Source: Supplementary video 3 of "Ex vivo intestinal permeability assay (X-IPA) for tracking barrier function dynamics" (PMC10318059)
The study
The authors keep intact intestine from 14-day-old C57BL/6 mice alive in a culture device, infuse a fluorescent tracer into the lumen, and film the medium outside the tissue to follow gut permeability over time under different luminal treatments.

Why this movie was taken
It applies the assay to ethanol. Colons received 4 kDa FITC-dextran (green) in the lumen, in sterile medium alone (Ctrl, top row) or with 5% ethanol (EtOH, bottom row). Left column: fluorescence microscope (Dino-Lite) images. Middle column: pseudo-colours from the analysis software showing fluorescence intensity in the medium; the segmented tissue, which is not measured, is the dark blue band. Right: mean fluorescence intensity (MFI) of the medium, normalized, against minutes (EtOH blue, Ctrl green), with a printed clock. Frames are 10 min apart, about 4 h in all; the plot runs to 220 min. The first and last frames supplied both read 220 min. No scale bar.

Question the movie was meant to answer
Does luminal ethanol change how much tracer reaches the surrounding medium compared with control, and if so, when?

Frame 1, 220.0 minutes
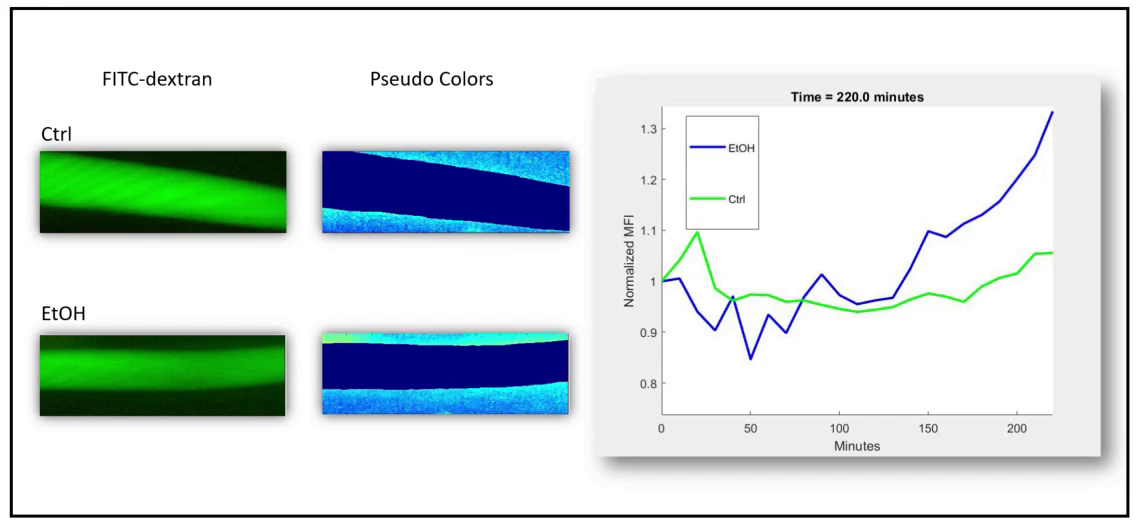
Two living mouse colons hold 4 kDa FITC-dextran in the lumen. Each is lined by a single epithelial layer beneath mucus, whose tight junctions restrict passage between cells; tracer that crosses must still diffuse through the lamina propria and muscle to reach the medium. Dextran has no dedicated transporter, so its appearance outside mainly reports paracellular leak or epithelial gaps. The experiment asks whether 5% luminal ethanol loosens this barrier; in Caco-2 intestinal monolayers, ethanol redistributes junction proteins and F-actin and lets more 4 kDa FITC-dextran through within 3 hours [PMC4165763].

Although shown first, this frame carries the 220-minute clock, so it shows the endpoint, not the intact starting state. Both colons still retain abundant tracer, and the control wall shows oblique bands, probably mucosal folds. The ethanol-treated colon has leaked more relative to its own start: its medium stands near 1.33, against about 1.06 for control, and is brightest along one flank. The plotted traces cross in the first 80 minutes; ethanol then stays above control, but the gap is small until about 130 minutes and widens afterwards, which suggests delayed barrier failure, slow transit through the wall, or both. The frame cannot distinguish junction opening from cell loss, and one trace per condition gives no measure of variability.

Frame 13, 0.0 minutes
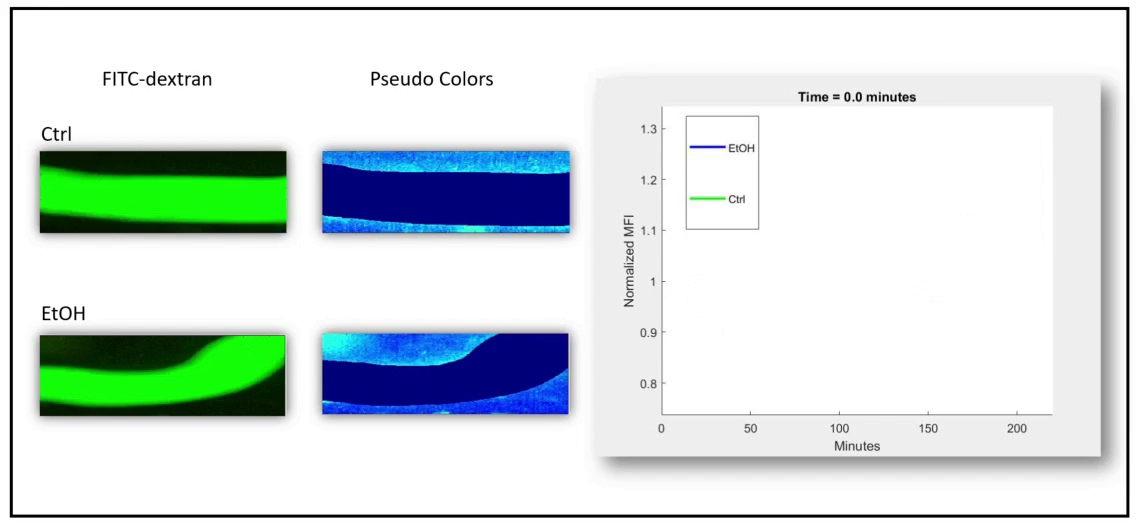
The clock now returns to zero, so this is the true baseline: both colons have just been filled with FITC-dextran, and any ethanol injury to the epithelium has had little time to develop. The tracer fills each lumen so brightly that the signal saturates and hides the folds seen at 220 minutes. By then both lumens are dimmer, the ethanol one more so. Leak may contribute, but luminal flow, dilution or bleaching could too, and saturation prevents measuring the loss.

The ethanol colon starts bent and later lies straighter, while the control tilts; muscle activity or passive settling could explain either. The medium already carries some signal, probably residual tracer or light scattered from the lumen, so normalization matters. The ethanol medium is already brighter along the same flank, so the endpoint asymmetry I noted is not by itself evidence of a local ethanol-induced leak. Its brightest patch, at one end of that flank, also has a colour balance unlike the tracer in the lumen, so part of it is probably stray light rather than escaped dextran. No trace is plotted yet.

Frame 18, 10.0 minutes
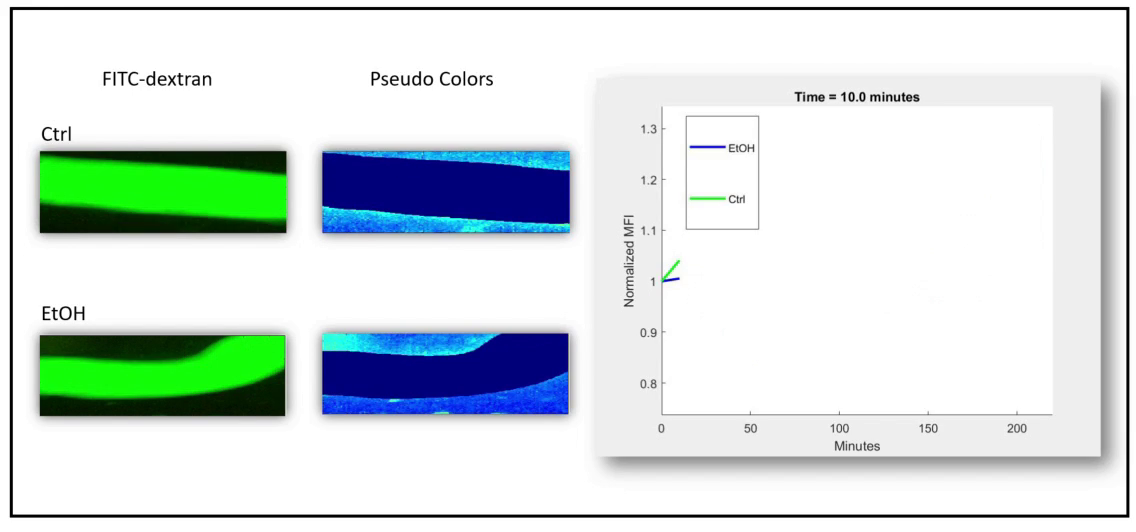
Ethanol has not opened the colon's barrier measurably in the first ten minutes. Its medium stays near 1.005 of baseline, while the control rises to about 1.04, opposite to the endpoint order. A small control leak is possible, but the control colon has already tilted, changing which medium is sampled and how much glow from the lumen enters it, so this rise is weak evidence of epithelial permeability. The tilt I noted at 220 minutes therefore began early.

The ethanol colon keeps its bend but shifts, and its straighter stretch widens by nearly a tenth. The control widens too, by somewhat less, so a shared cause such as continued luminal filling fits better than an ethanol effect on the circular muscle. Ethanol's action on gut muscle is in any case dose-dependent elsewhere, relaxing some preparations at low and contracting others at higher concentrations [PMC8843239]. Both lumens remain saturated with tracer, so the driving gradient is intact. The lack of ethanol-specific escape probably means junctions still hold, or early leak has not yet crossed the wall.

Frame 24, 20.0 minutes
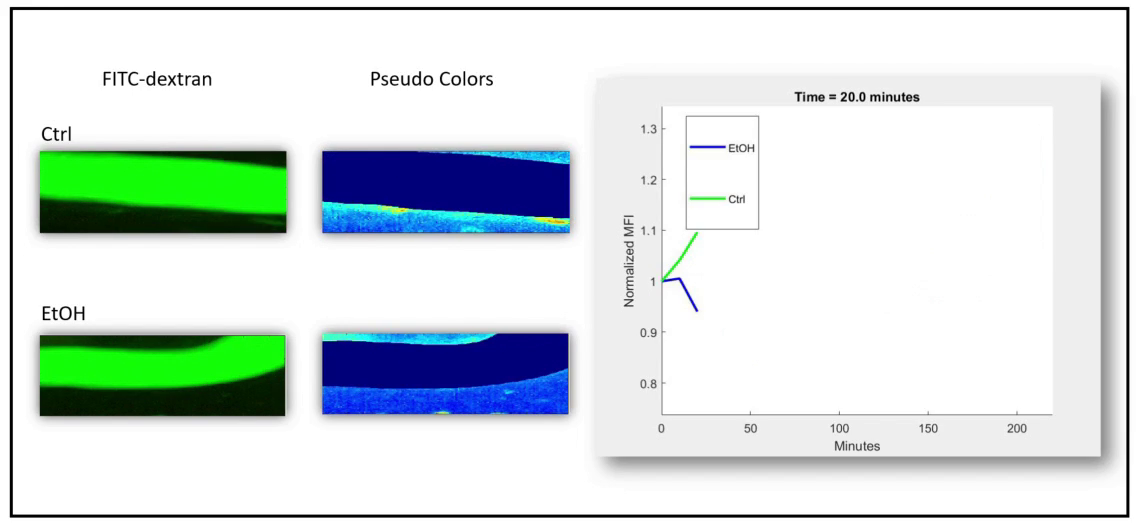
The ethanol colon still shows no excess leak. Its medium falls to about 0.94 of baseline while the control's climbs to about 1.10. Tighter junctions could slow further escape but could not pull dextran back from the medium, so the fall must come from dilution, mixing or sampling. Sampling fits best: the ethanol colon has moved toward its brighter flank, covering much of that medium and exposing more of the dim side.

The control's rise comes with small bright patches just outside one wall, matching faint streaks in the FITC-dextran image. These could be tracer seeping through a weak spot, but tracer-stained mucus or light reflected from the wall are equally plausible, and this colon has moved too. Both colons shift the same way, which favours passive displacement over ethanol-specific muscle activity. The ethanol colon widens only slightly more, by a few percent, so the distension is levelling off, as expected if each gut was being filled rather than losing muscle tone. Both lumens remain saturated, so the gradient driving leak persists.

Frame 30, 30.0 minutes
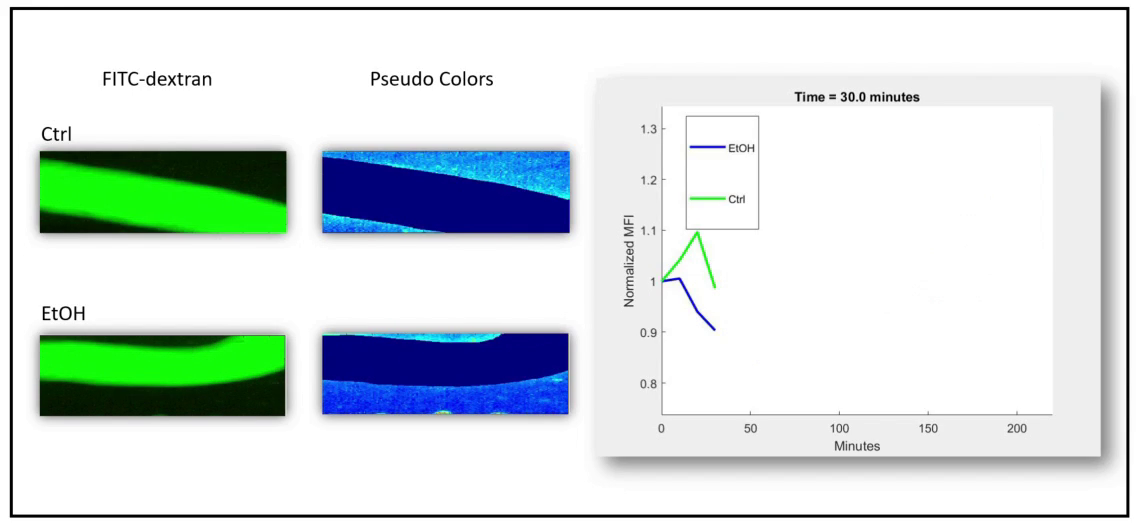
Neither colon shows a sustained leak at 30 minutes. The control medium drops from about 1.10 to 0.985 of baseline, cancelling its earlier rise, while the ethanol medium eases to about 0.905. The control colon has swung further, covering much of the flank that held the bright patches and opening a broad stretch on the other side. One patch lay beside a length of wall still in view, yet no bright spot remains there, which weakens my seepage idea; dextran-stained mucus or reflection, now hidden by the tissue, fits better.

The ethanol colon moves the opposite way, flattening its bend at similar width and covering still more of its brighter flank, which again explains the fall without any tightening of junctions. These opposite movements weaken my case for shared passive displacement; independent muscle activity or settling of each colon could contribute. Both lumens remain saturated with tracer, so ethanol damage, if begun, is not yet detectable.

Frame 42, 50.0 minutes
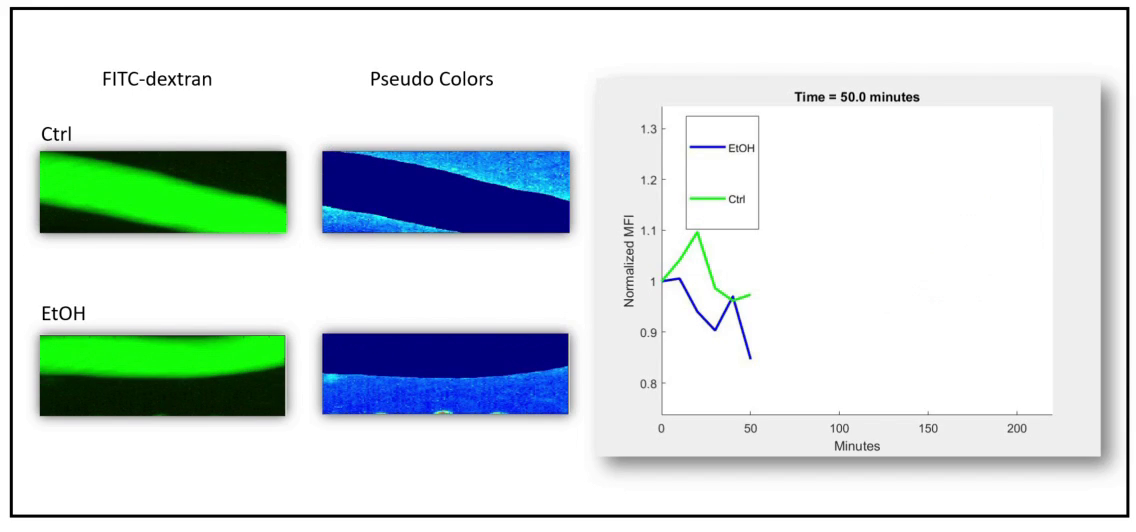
The ethanol colon still shows no excess leak, and its own movement now explains its trace. At 40 minutes it shifts back, uncovering its brighter flank, and the medium reading rises to about 0.97 of baseline. By 50 minutes it has swung over that flank entirely, leaving only the dimmer side to measure, and the reading falls to about 0.85. Epithelial permeability cannot produce such a rise and fall, so this strengthens my sampling explanation. A small brighter patch beside the wall could be early seepage or lumen glow.

The reversal argues against simple one-way settling; muscle contraction and relaxation, or changing luminal pressure, are likelier. The control colon, nearly still until 40 minutes, then tilts further and its wall becomes gently wavy, possibly from local smooth-muscle contraction. Its medium stays near 0.97, showing no accumulating leak. Both lumens still hold saturating FITC-dextran, so the gradient persists, but modest junction opening in the ethanol colon could be masked.

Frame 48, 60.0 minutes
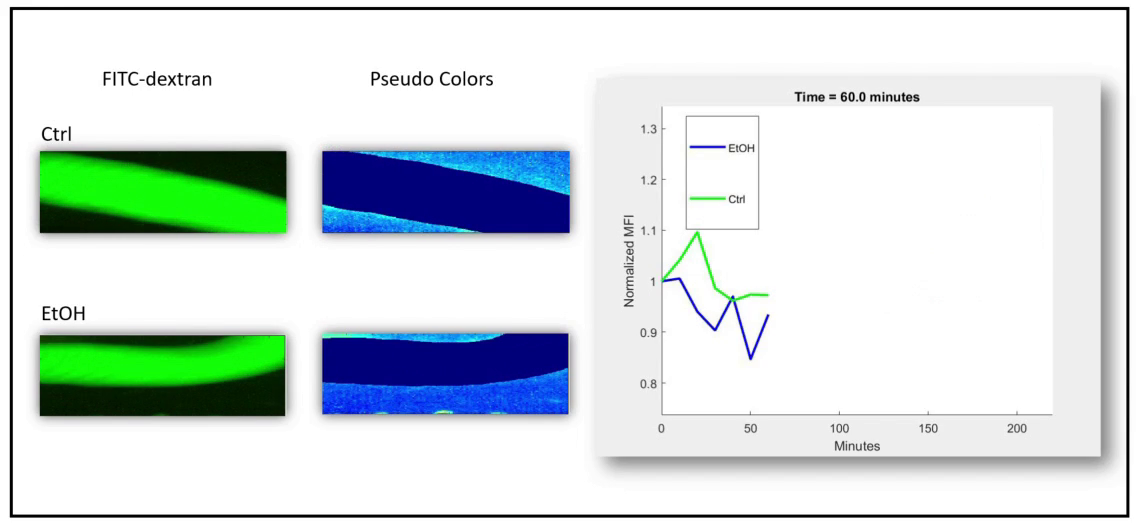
The ethanol colon's barrier may now be starting to pass tracer, beneath a reading dominated by movement. It swings back and uncovers a strip of its brighter flank, and its medium reading recovers from about 0.85 to 0.935 of baseline, still below control. Re-exposing that flank explains most of the rise. Yet the medium on the opposite, dimmer side, flat until 50 minutes, also brightens by a few percent, most clearly well away from the wall. This could be the first escaped FITC-dextran, or brighter medium stirred across by the moving colon. The brighter patch beside its opposite wall is gone, so lasting seepage there is unlikely. The repeated back-and-forth fits intermittent muscle activity or fluctuating luminal pressure.

The control colon loses its wavy outline and becomes smooth, consistent with a local contraction relaxing, while its medium stays near 0.97, giving no sign of accumulating leak.

Faint oblique streaks now show at one end of the ethanol lumen, so FITC-dextran signal is no longer uniformly saturated there. They are probably mucosal folds displacing tracer, revealed by slight dilution or a thinner luminal layer; they do not by themselves indicate epithelial damage.

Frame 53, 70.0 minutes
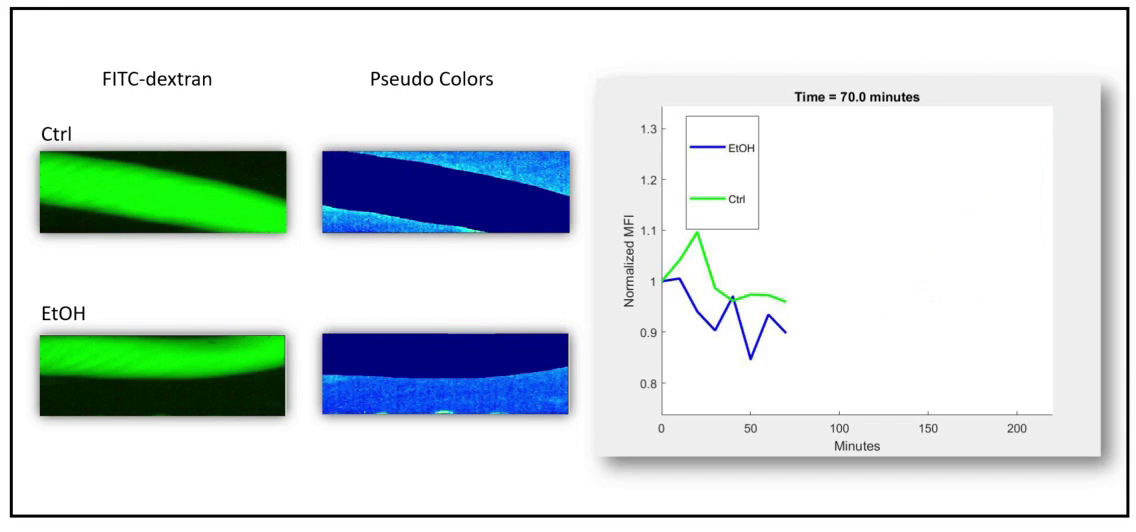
The ethanol colon is probably losing a little tracer already. It shifts back over its brighter flank, and the analysis mask hides the sliver still left there, so the medium reading falls from about 0.935 to 0.90 of baseline, as sampling predicts. But the dimmer side itself brightens again, and with the same flank excluded at 50 minutes the reading was only about 0.85. Almost the same stretch of medium is measured both times, so the gain of roughly 6 to 8% is not a change of sampling. FITC-dextran crossing the wall would explain it, although medium mixed across from the brighter side by the colon's swings could contribute. The control colon hardly moves and its medium eases to about 0.96, so its barrier appears to hold.

Oblique streaks now extend along much of the ethanol lumen and appear faintly at one end of the control. Mucosal folds are probably emerging in both as the luminal FITC-dextran signal drops below saturation. The dimming ethanol lumen cannot be casting more glow on the medium, which favours real tracer outside. The folds' presence in both colons favours a shared cause, such as dilution, bleaching or a thinner luminal layer, over ethanol injury, although they are more extensive with ethanol.

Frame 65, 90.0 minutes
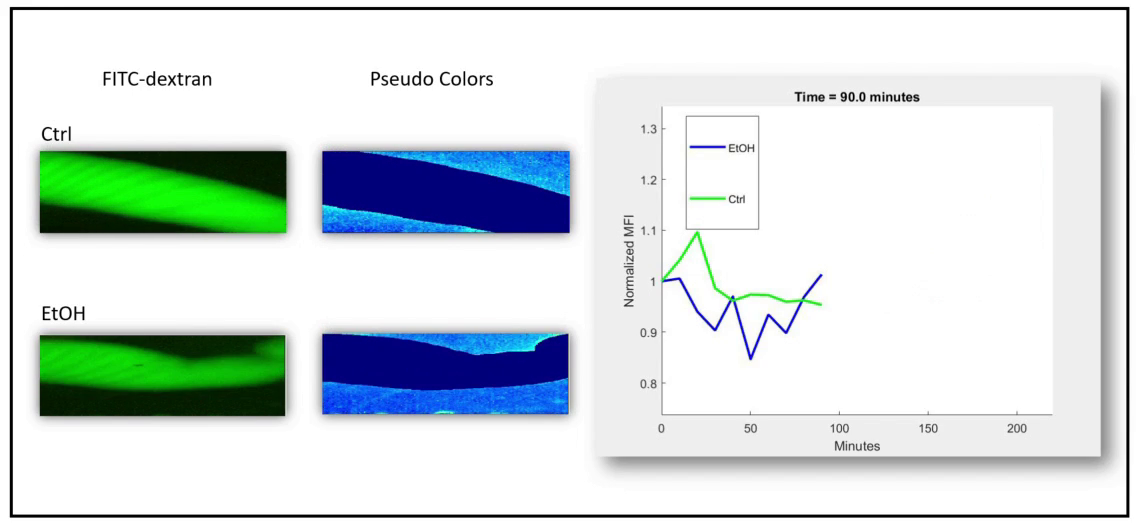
The ethanol colon probably keeps passing tracer, then contracts or kinks strongly. At 80 minutes it still covers nearly all of its brighter flank, yet its reading climbs from about 0.90 to 0.97 because the dimmer side itself brightens by some 6%, which fits FITC-dextran accumulating outside. The further step to 1.01 at 90 minutes, overtaking control (about 0.955), comes mainly from sampling: the movement bares the brighter flank while the dim side stays level.

By 90 minutes one segment has narrowed by about a quarter, while the neighbouring stretch widens by about a tenth, as expected if circular muscle squeezes luminal fluid along. A blurred piece of gut also appears beside the narrow segment, so the colon has bent sharply, partly out of focus; kinking could therefore produce the indentation. If it is contraction, smooth muscle still works after 90 minutes of ethanol. A dark mark shifts along the gut by about two gut widths while the folds beside it hardly move, so it is probably loose surface material, not a sign of shortening.

The control's medium stays flat, so its barrier appears to hold. Mucosal folds now show along much of its lumen too, strengthening a shared cause over ethanol injury.

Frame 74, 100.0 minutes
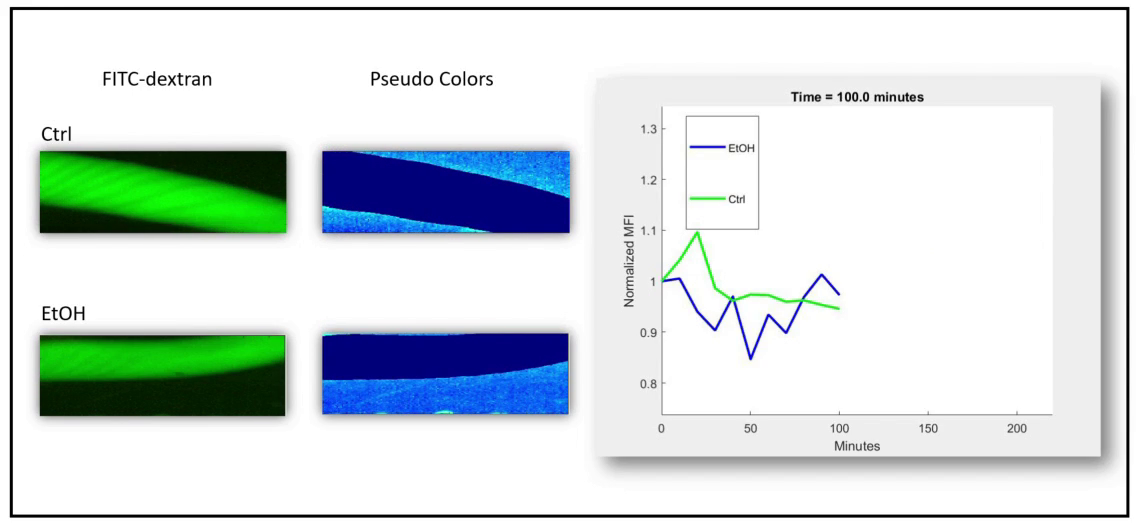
The ethanol colon relaxes or unkinks, and its slow tracer leak pauses. Its indentation is gone within ten minutes, leaving a smooth tube of fairly even width, so the narrowing was reversible. The mucosal folds at its visible end return to nearly the positions they held at 80 minutes, so that stretch has not rolled. The dark mark moves partway back and toward one edge, independently of the folds, as loose material would. Contraction and a kink explain the indentation about equally well.

The colon again covers nearly all of its brighter flank, leaving only a thin sliver, and its medium reading falls from about 1.01 to 0.975 of baseline, as sampling predicts. In similar positions it read about 0.85 at 50 minutes, 0.90 at 70 and 0.97 at 80. The mostly dimmer side has therefore gained some 15% since 50 minutes but little since 80. This fits an early dose of FITC-dextran reaching the medium, probably through loosening junctions or small epithelial gaps, though mixing from the brighter side could contribute.

The control colon barely moves and its medium eases to about 0.945, showing no accumulating leak.

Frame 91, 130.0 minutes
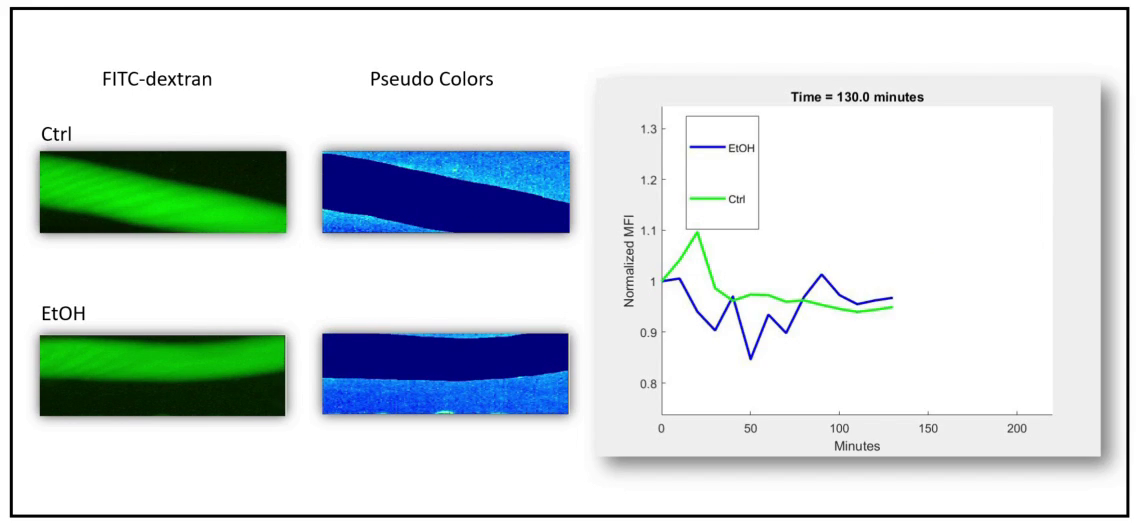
The ethanol colon enters a quiet phase, with no further build-up of leaked tracer. Its medium dips to about 0.955 of baseline at 110 minutes, then edges up to 0.968, but the control rises almost in parallel, from about 0.94 to 0.95. The gap stays near 0.02, smaller than at 100 minutes. The dimmer side is level across these thirty minutes but keeps the gain of some 15% it made between 50 and 80 minutes, so the earlier leak was not a passing fluctuation. The late rise in the reading could be sampling, since the colon sags slightly and uncovers a little more of its brighter flank.

The dark mark fades to at most a faint notch at the wall, consistent with loose material drifting off. The ethanol colon makes no new indentation, and the control only tilts a little further. Folds persist in both, so gross mucosal architecture appears intact, but junction opening or patchy cell loss would be invisible here. If ethanol damage is still developing, it does not yet add tracer faster than the medium disperses it.

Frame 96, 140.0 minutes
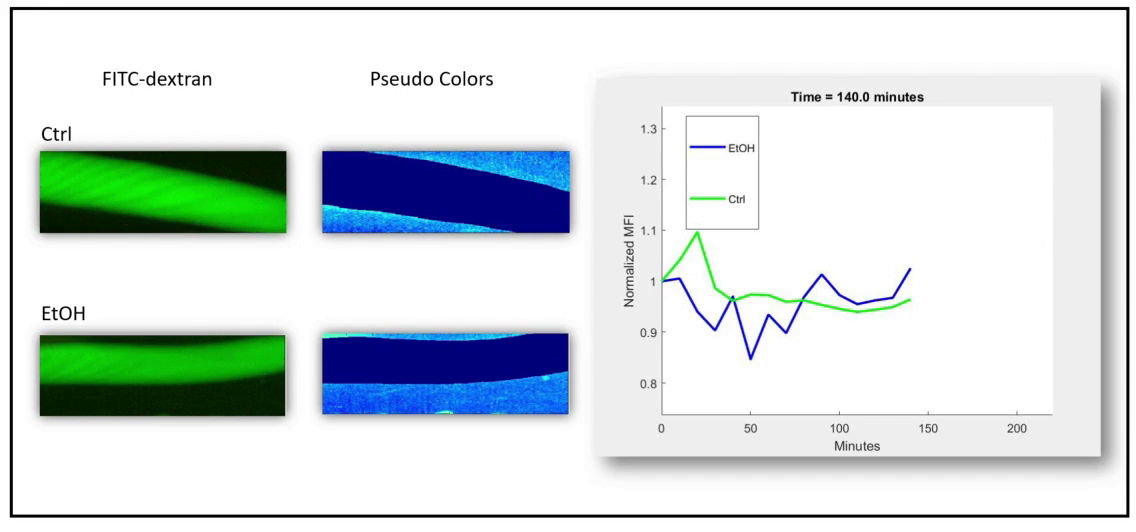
The ethanol colon separates more clearly from control, but this step is not yet clean evidence of further barrier failure. Its medium rises from about 0.968 to 1.025 of baseline while control gains only about 0.015, so the gap roughly triples to 0.06. One end of the ethanol colon has shifted away from its brighter flank, uncovering a wider, brighter strip, so sampling and lumen glow must supply part of the rise. The opposite, dimmer medium also brightens by a few percent after its plateau, so tracer escape may be resuming. It shows no obvious new plume, which argues against an abrupt local rupture; diffuse dextran escape through loosened junctions or small epithelial gaps remains possible.

The control colon reverses some of its tilt, covering medium on one side and exposing more on the other, which could account for its small gain. Folds persist in both colons and no new constriction forms. If the ethanol reading keeps climbing while the colon stays put, leak would become the better explanation.

